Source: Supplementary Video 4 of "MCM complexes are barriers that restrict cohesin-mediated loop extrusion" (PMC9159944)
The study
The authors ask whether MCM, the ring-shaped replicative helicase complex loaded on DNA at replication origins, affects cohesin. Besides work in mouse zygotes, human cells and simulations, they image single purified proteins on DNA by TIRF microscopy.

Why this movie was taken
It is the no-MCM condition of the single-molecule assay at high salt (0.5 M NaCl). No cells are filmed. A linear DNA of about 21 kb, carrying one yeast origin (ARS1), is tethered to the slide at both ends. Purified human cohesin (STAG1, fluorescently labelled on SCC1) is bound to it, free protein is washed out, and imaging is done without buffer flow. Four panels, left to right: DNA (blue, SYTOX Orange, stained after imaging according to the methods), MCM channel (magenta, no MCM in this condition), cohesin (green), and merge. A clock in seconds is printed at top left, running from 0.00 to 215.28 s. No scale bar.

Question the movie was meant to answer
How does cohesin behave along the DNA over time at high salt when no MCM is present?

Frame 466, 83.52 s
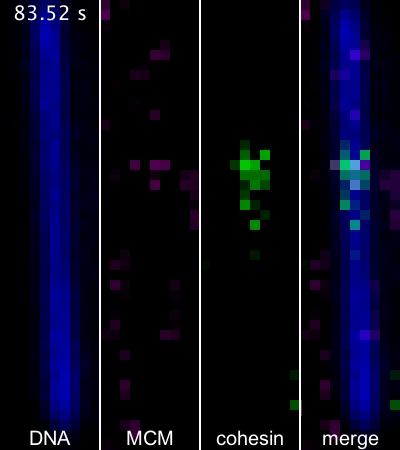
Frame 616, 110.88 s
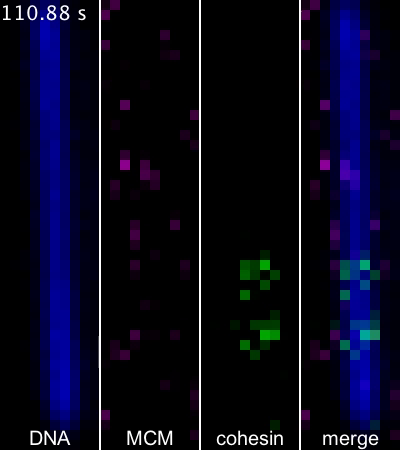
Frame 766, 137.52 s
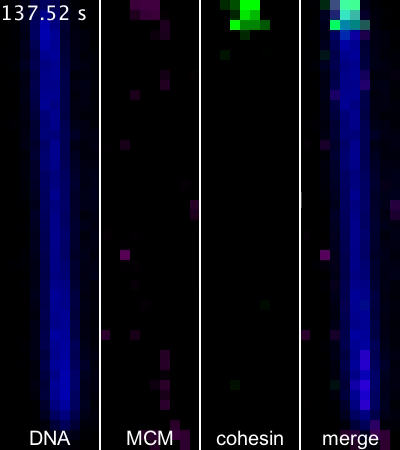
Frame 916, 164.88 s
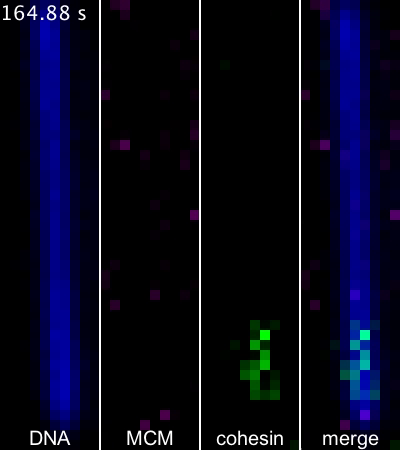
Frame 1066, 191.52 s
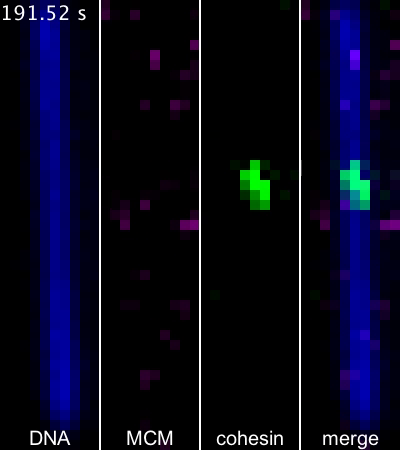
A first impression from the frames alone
Cohesin avoids one end third for about 30 s, as if a transient barrier had formed. Seen: from about 112.5 to 142 s the track never enters this third, although cohesin moves fast, crosses the midpoint often and reaches the opposite tether. The sampled exposures at 116.64, 123.12, 129.24, 135.36, 137.52 and 141.48 s all lie in or near the other half. Before and after this window it enters the third repeatedly. Inference: with the notes' estimate of about 30 kb² per second, a walker with one reflecting end and free entry at 14 kb would stay out for 30 s with a chance of order 1 in 100,000 from a given start. The window and region were chosen after the fact and D is uncertain, so this overstates the case, but chance looks weaker than the notes suggest. The excluded boundary lies about a third of the way along the DNA. The notes place origin-bound MCM at about a third in the companion movie, but DNA orientation here is unknown. Candidates are a temporarily bound unlabelled protein, a transient DNA-surface contact, a local DNA structure or chance.

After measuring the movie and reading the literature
Cohesin's half-minute stay-away: probably chance, no barrier
One cohesin molecule sliding on bare DNA barely visits one end for about 30 seconds, but a simulated random walk at its measured speed gives a lull this striking in roughly 4 to 20 percent of movies, and its positions do not pile up as they would against a wall.

What could not be tested comes first: there is one molecule, no second no-MCM movie at this salt, no live DNA image, and no known orientation. The cause of the lull is therefore inferred.

Cohesin rings slide on naked DNA by thermal motion; at 0.5 M salt this one crosses a 21 kb molecule within seconds. The first reader saw it stay away from one end from 112.5 to 142 s and suspected a short-lived barrier.

The lull is real. In 82 consecutive exposures no centroid lies beyond row 29 of about 40, a 29.9 s absence, the movie's longest. But it concerns the last 27%, not a third, for which the longest absence is 19.1 s. One of the 82 exposures, at 131.76 s, is a streak with 44% of its light at or beyond row 30. The published kymograph shows the same lull without comment in the text I read.

Two tests separate barrier from luck. First, rarity. I simulated a free walker between two tethers, drew it with the camera's half-time exposure and tracked it with the same code. Allowing for the free choice of end and boundary, 221 and 294 of 1500 simulated movies were as extreme at D=120 rows²/s, but only 57 of 1500 at D=140. Both values fit the steps comparably, so the lull is somewhere between unremarkable and mildly unusual, not one in 100,000. That figure ignored entries between exposures, which lengthen the median longest gap by about 4 s, and the many places and times where a gap could have been noticed. The scan finds both real MCM barriers, and 53-76% of simulated 30 s walls, so it could miss one.

Second, pile-up. A ring penned by a wall keeps touching it. Beside the MCM barrier in Video 5, 14-36 of 82 exposures fall within 4.5 rows of the limit; here 2 do. With a simulated wall at row 29, 0 of 366 runs left as few as 2 exposures beyond row 24.5, the observed number. Chance lulls of similar length did so in 9-17% of cases. Walls nearer the middle were passed; one at exactly row 28 is only marginally rejected. No magenta signal appears.

The slower no-MCM molecule in Video 1 stays away from one end for 39 s, which free diffusion also explains.

Shown: a conspicuous lull, one entry during it, no pile-up. Inferred: chance. A soft or very leaky obstacle is not excluded. Many no-MCM molecules aligned by orientation would decide. The authors' reply to referees, that turning back at the origin without MCM is Brownian and alike at other sequences, agrees with the ordinary reading, and PMC5167347 already describes such free diffusion.

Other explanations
1. Temporary wall near row 29, about 2%. For: the gap; row 29 is near one of the two places ARS1 (about 5.5 kb from an end, Extended Data Fig. 9h) could lie. Against: no pile-up (0 of 366 walled runs match; walls at 28-30 predict 9-15 exposures beyond row 24.5, P 0.002-0.04). Walls at 24-27 are passed by the 28.9 centroid (P at most 0.003). A wall at exactly 28 is only marginal (P about 0.03 on each count). Local maxima are spread from 15.9 to 28.9. In Video 5, 14-36 of 82 exposures lie within 4.5 rows of the MCM limit; here 2.
2. Soft or extended obstacle (surface contact, tension change), about 6%. It could give sparse visits without pile-up. Not tested: the DNA picture is one still, stained afterwards.
3. Strongly leaky point obstacle, about 2%. Only weakly tested, because few leaky runs stay out long enough (4 at 20% leak).
4. Labelled MCM: no bright row in the window; largest deviations are dim (-2.7 SD at rows 33-34).
5. Missed detections: excluded, apart from frame 733.

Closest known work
PMC9159944 (source, passages opened): same molecule as a kymograph; treats the motion as a Brownian random walk; lasting exclusion is shown with MCM. PMC5167347 (passages opened), the nearest other paper: human cohesin diffuses freely on doubly tethered DNA in high salt (1.72 µm²/s), passes small obstacles and is stopped by CTCF and large ones; no temporary exclusion on bare DNA in the passages read. PMC10132984 (passages opened): CTCF blocks diffusing cohesin; there the barrier is an identified bound protein. Left as new: nothing established, since the lull is compatible with the known diffusion.

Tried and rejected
Repeated frames (none); missed spots (only frame 733); slower motion in the window (expected of chance lulls: 51-73% of them have steps this small); magenta line (none); bleaching (same intensity after the window); walls at rows 24-30; complete and leaky walls through the same tracker; a lasting obstacle (row 28 is crossed 62 times one way and 61 the other over the movie). A correction to my first draft: its 'up to 40 percent' rested on diffusion values too low to fit the steps. DNA orientation in this crop is unknown; MCM kymographs place the origin near the top, but flipping here cannot be checked.

